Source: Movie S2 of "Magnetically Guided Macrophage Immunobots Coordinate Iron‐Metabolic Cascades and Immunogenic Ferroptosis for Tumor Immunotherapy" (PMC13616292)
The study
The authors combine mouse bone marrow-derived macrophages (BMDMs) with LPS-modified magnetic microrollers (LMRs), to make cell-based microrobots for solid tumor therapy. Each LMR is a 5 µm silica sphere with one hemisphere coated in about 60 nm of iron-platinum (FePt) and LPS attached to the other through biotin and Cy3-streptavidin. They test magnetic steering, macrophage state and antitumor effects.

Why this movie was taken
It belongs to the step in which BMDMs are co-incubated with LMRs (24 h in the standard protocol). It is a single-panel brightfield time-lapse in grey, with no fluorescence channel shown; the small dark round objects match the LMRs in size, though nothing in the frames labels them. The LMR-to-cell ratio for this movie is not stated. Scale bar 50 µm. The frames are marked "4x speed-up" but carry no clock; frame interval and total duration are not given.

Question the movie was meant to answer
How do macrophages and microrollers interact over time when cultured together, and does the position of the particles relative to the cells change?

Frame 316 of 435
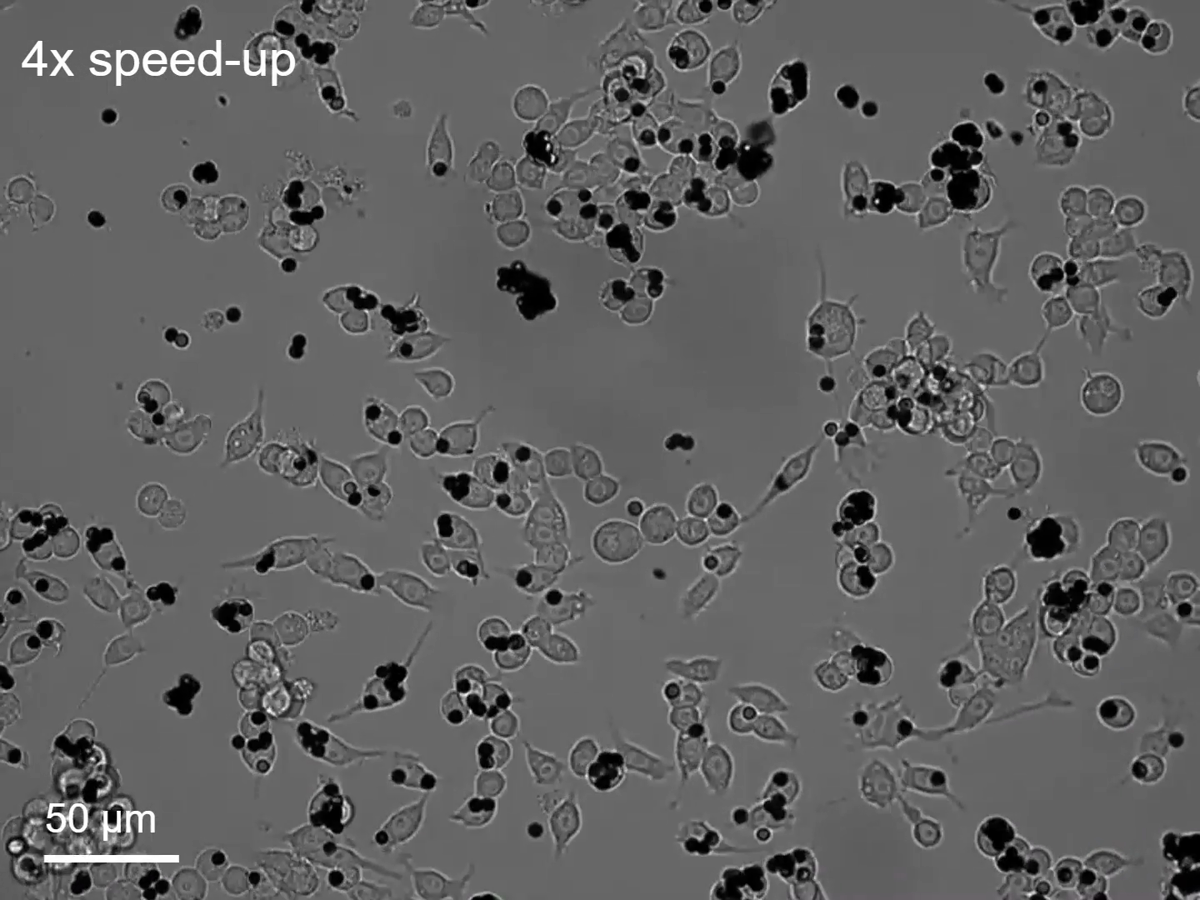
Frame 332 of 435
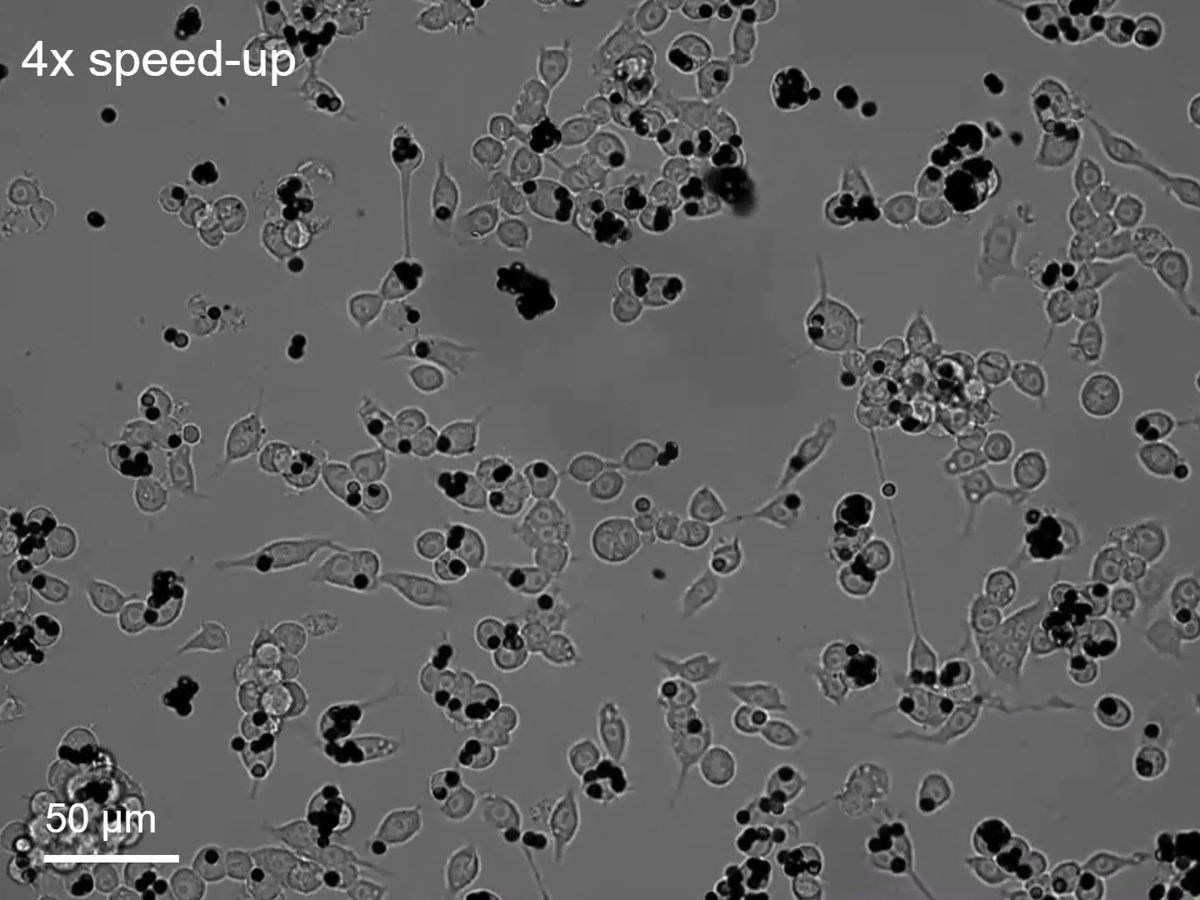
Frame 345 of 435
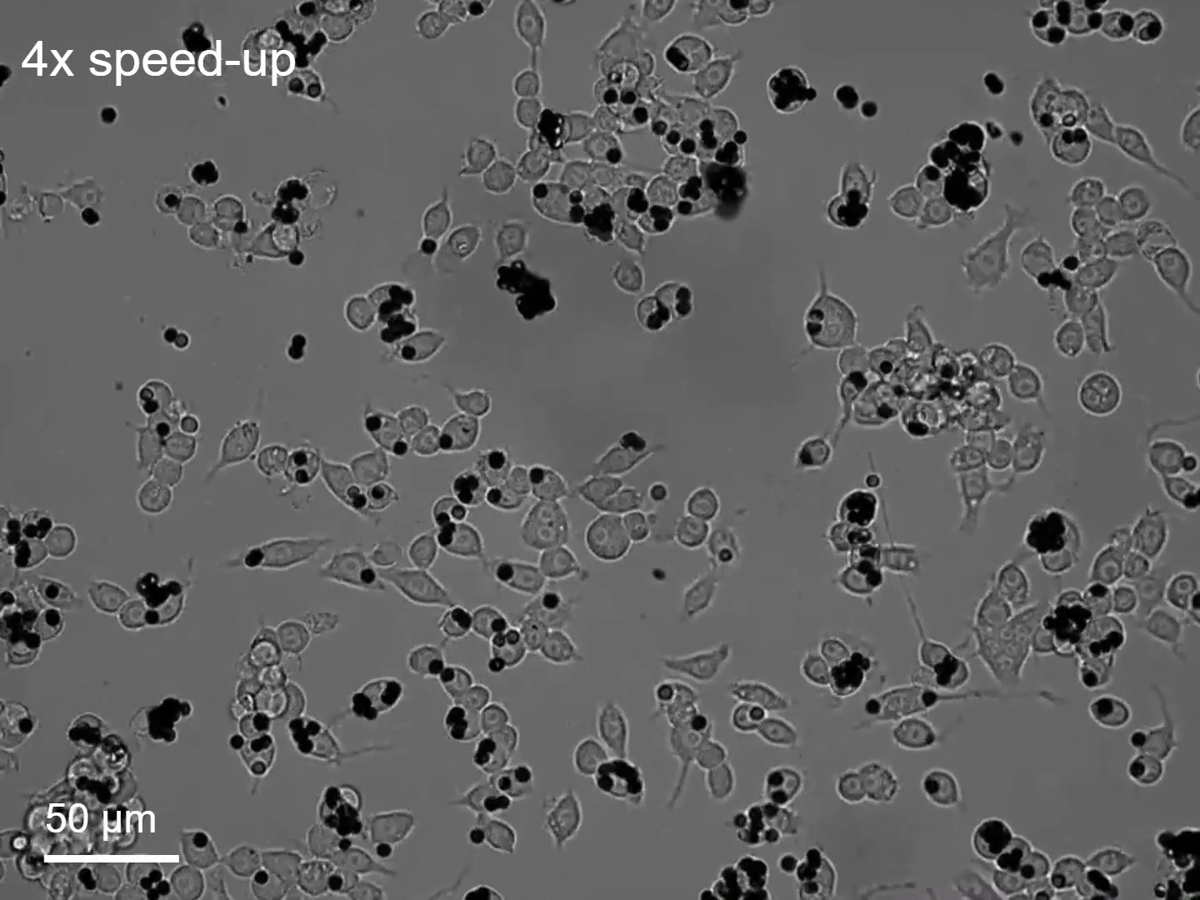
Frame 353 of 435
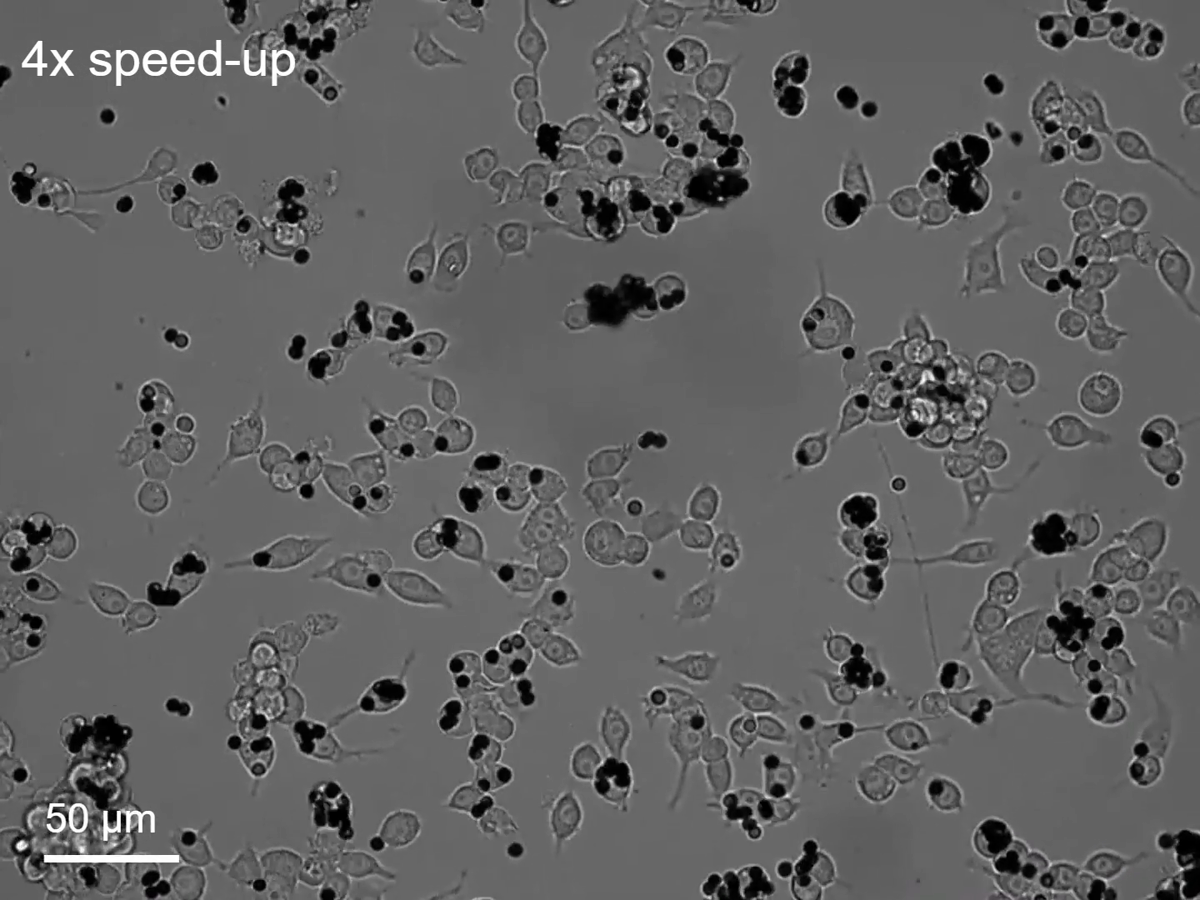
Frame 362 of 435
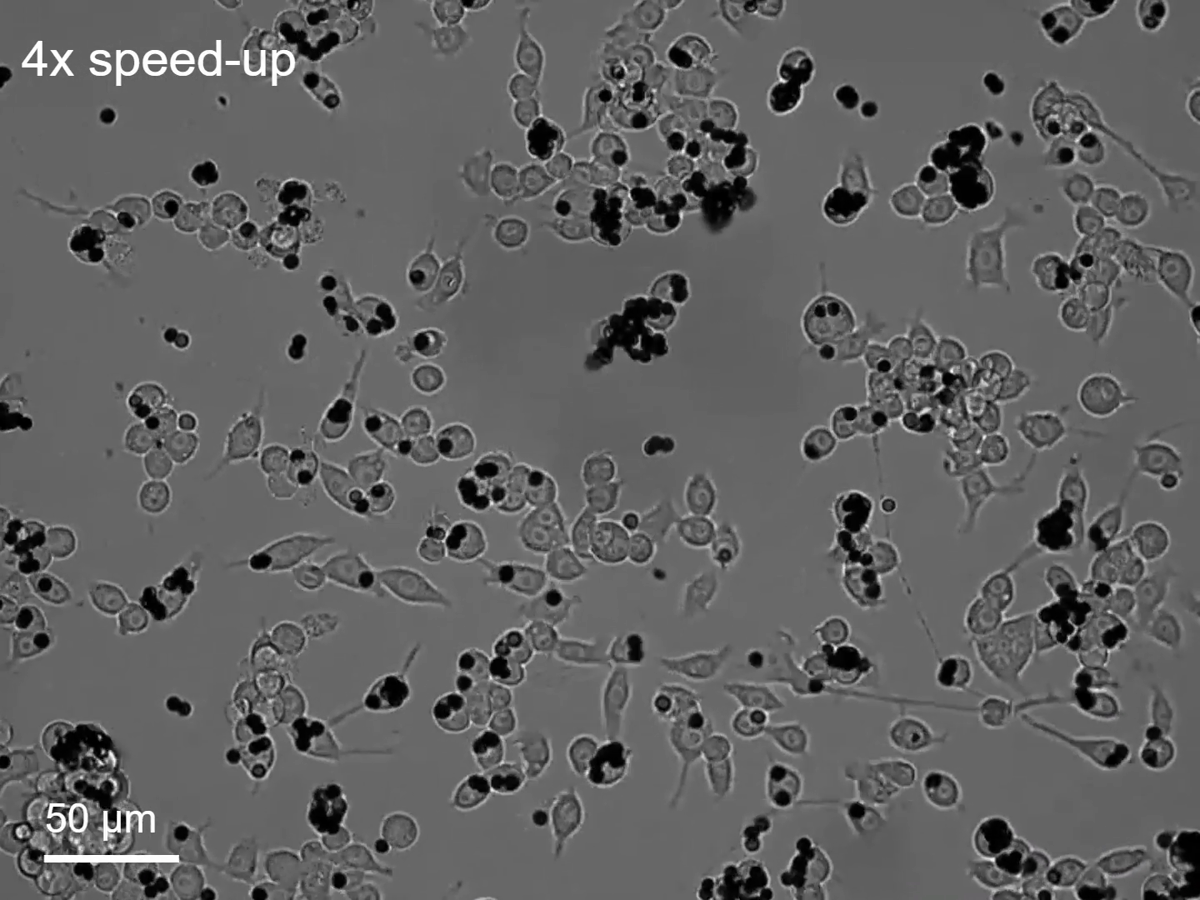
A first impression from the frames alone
Two retained spheres cross a nearly stationary macrophage from one side to the other. Frames: by 311-316 this cell has handed its outer spheres to a small neighbour and kept two inside its outline at the left edge. They stay there to about 345, lie near the middle at 362, and reach the opposite side by 377-387, where they remain to 435. The outline hardly moves and the spheres never project clearly beyond it. Established: phagosomes are carried along microtubules, and surface beads can also ride cortical flow. Inference: this is the best candidate here for internalised, trafficked particles, and it bears directly on particle position relative to the cell. The exchange may have sorted surface-held spheres (given away) from enclosed ones (kept).

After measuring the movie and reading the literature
Two swallowed-looking beads circle a macrophage's nucleus
In one nearly stationary macrophage, two touching 5 µm magnetic beads that stay inside the cell outline do not cut across the cell but swing in an arc around the nucleus, while the surrounding cell contents also shift the same way inside an edge that stays put.

Two things cannot be tested in this movie: whether the spheres are enclosed, and what drives them. What follows rests on one cell out of three that I followed, all picked by eye.

The movement the first reader saw is real, but its geometry is different. The macrophage beside the right-hand cluster holds two touching spheres at its left edge until about frame 350, then shifts them to the lower right by about 378, where they stay. With the outline traced in every frame from 306 to 435, the pair turns about 208 degrees clockwise around a centroid that wanders less than a micrometre, and never comes closer to it than 3.6 µm. It goes around the cell, not across it. Dark pixels beyond the outline average 0.3% during the transit. The same cell had already carried an enclosed pair clockwise from right to left between 250 and 300.

Is it only the spheres that move? With the spheres masked, cytoplasm texture in an outer ring also shifts clockwise during the transit, in 21 of 24 frame pairs at a median of 12 degrees, and not in a later still period. Pasting moving spheres onto the still cell produced almost no false shift in that ring. It did produce one in the inner zone, so the apparent turning of the nucleus, also marked by eye, is weaker evidence. The spheres move about 24 degrees in the same interval, faster than the texture, and their joining line turns only 136 degrees. This is a partial, non-rigid rotation, and motor-driven spheres stirring the cytoplasm remain a serious rival.

Bright-field has no depth, and beads lying on Caco-2 cells also circulate with the nucleus, so spheres on the upper surface are not excluded. A neighbour's removal of the outer spheres suits enclosure of the rest but is one event.

A second cell carries its sphere the opposite way while itself turning and travelling; a third keeps its sphere in one sector for about fifty frames and then shifts. No fixed handedness or frequency can be claimed. The one other movie opened is not comparable.

The source paper uses this movie only for engulfment; the supplement text has nothing on it; Fig. 2H-J could be read only as captions. The nearest known result is nuclear and cytoplasmic rotation in Caco-2 cells. What is left as new is one macrophage doing something similar with a 5 µm payload. A nuclear dye, an outside-only quencher, and nocodazole against blebbistatin would decide it.

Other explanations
1. Motor-driven phagosomes travel round the nucleus and stir or displace nucleus and cytoplasm: about 25%. For: spheres outrun the texture (a check against); large phagosomes are moved by dynein and stay near the nucleus. Against: needs the far cytoplasm to be dragged along as well. Not excluded.

2. Spheres on the dorsal surface riding circulating cortex: about 15%. For: beads on top of Caco-2 cells rotate with the nucleus, and bright-field has no depth, so the texture result does not exclude this. Against: almost no projection past the edge for over 100 frames, and a neighbour took the outer spheres but not these. Neither is decisive.

3. Whole cell turning: about 4%. Against: fibre anchors and outline stay. It does contribute in the right-edge cell.

4. Stage, magnetic or compression artefact: about 1%. Against: rotation about a fixed centroid, and no net texture shift in the later still period; no applied field is mentioned in the passages read for this movie.

Sorting of surface-held from enclosed spheres: 1 hand-off event (300-318); compatible, not shown.

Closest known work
Nearest: PMC12387757 (opened, passages): single Caco-2 cells; nucleus turns clockwise at about 50 deg/h, cytoplasm circulates the same way, dorsal beads and debris also rotate, driven by actomyosin. Same: nucleus, cytoplasm and carried objects turn together in a stationary cell, and carried objects (debris) can outrun the nucleus. Different: epithelial, persistent, always clockwise, many cells. Left as new: one macrophage carrying enclosed-looking 5 µm spheres, one main burst with pauses, handedness not established.

PMC5719076 (opened, passages): 3 µm phagosomes in J774 macrophages go persistently to the nucleus. Same: large phagosomes in macrophages. Different: radial, 1-3 µm, no orbit in passages read.

PMC9512794 (opened, passages): rotation and translation of single phagosomes in RAW264.7. Same: optically anisotropic particles in macrophages. Different: transport along microtubules, no orbit in passages read.

PMC6746390 and PMC1988836 (abstracts only): cargo transfer between phagocytes, related only to the hand-off.

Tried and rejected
Crossing through the centre: rejected, radius never below 3.6 µm. Rigid rotation: rejected, orbit 208 deg against axis 136 deg, and texture slower than spheres. Inner-zone texture as evidence for nuclear rotation: weakened by the pasted-sphere control. Fixed handedness: not supported, the second cell goes the other way. Disc-peak tracking merges the overlapping pair after 378, so dark-pixel centroids were used; axis meaningless near 384-396 where elongation is about 1. Frame 308 mask discarded. A check returned nothing and was rerun as a check. Real-time speed: no clock.

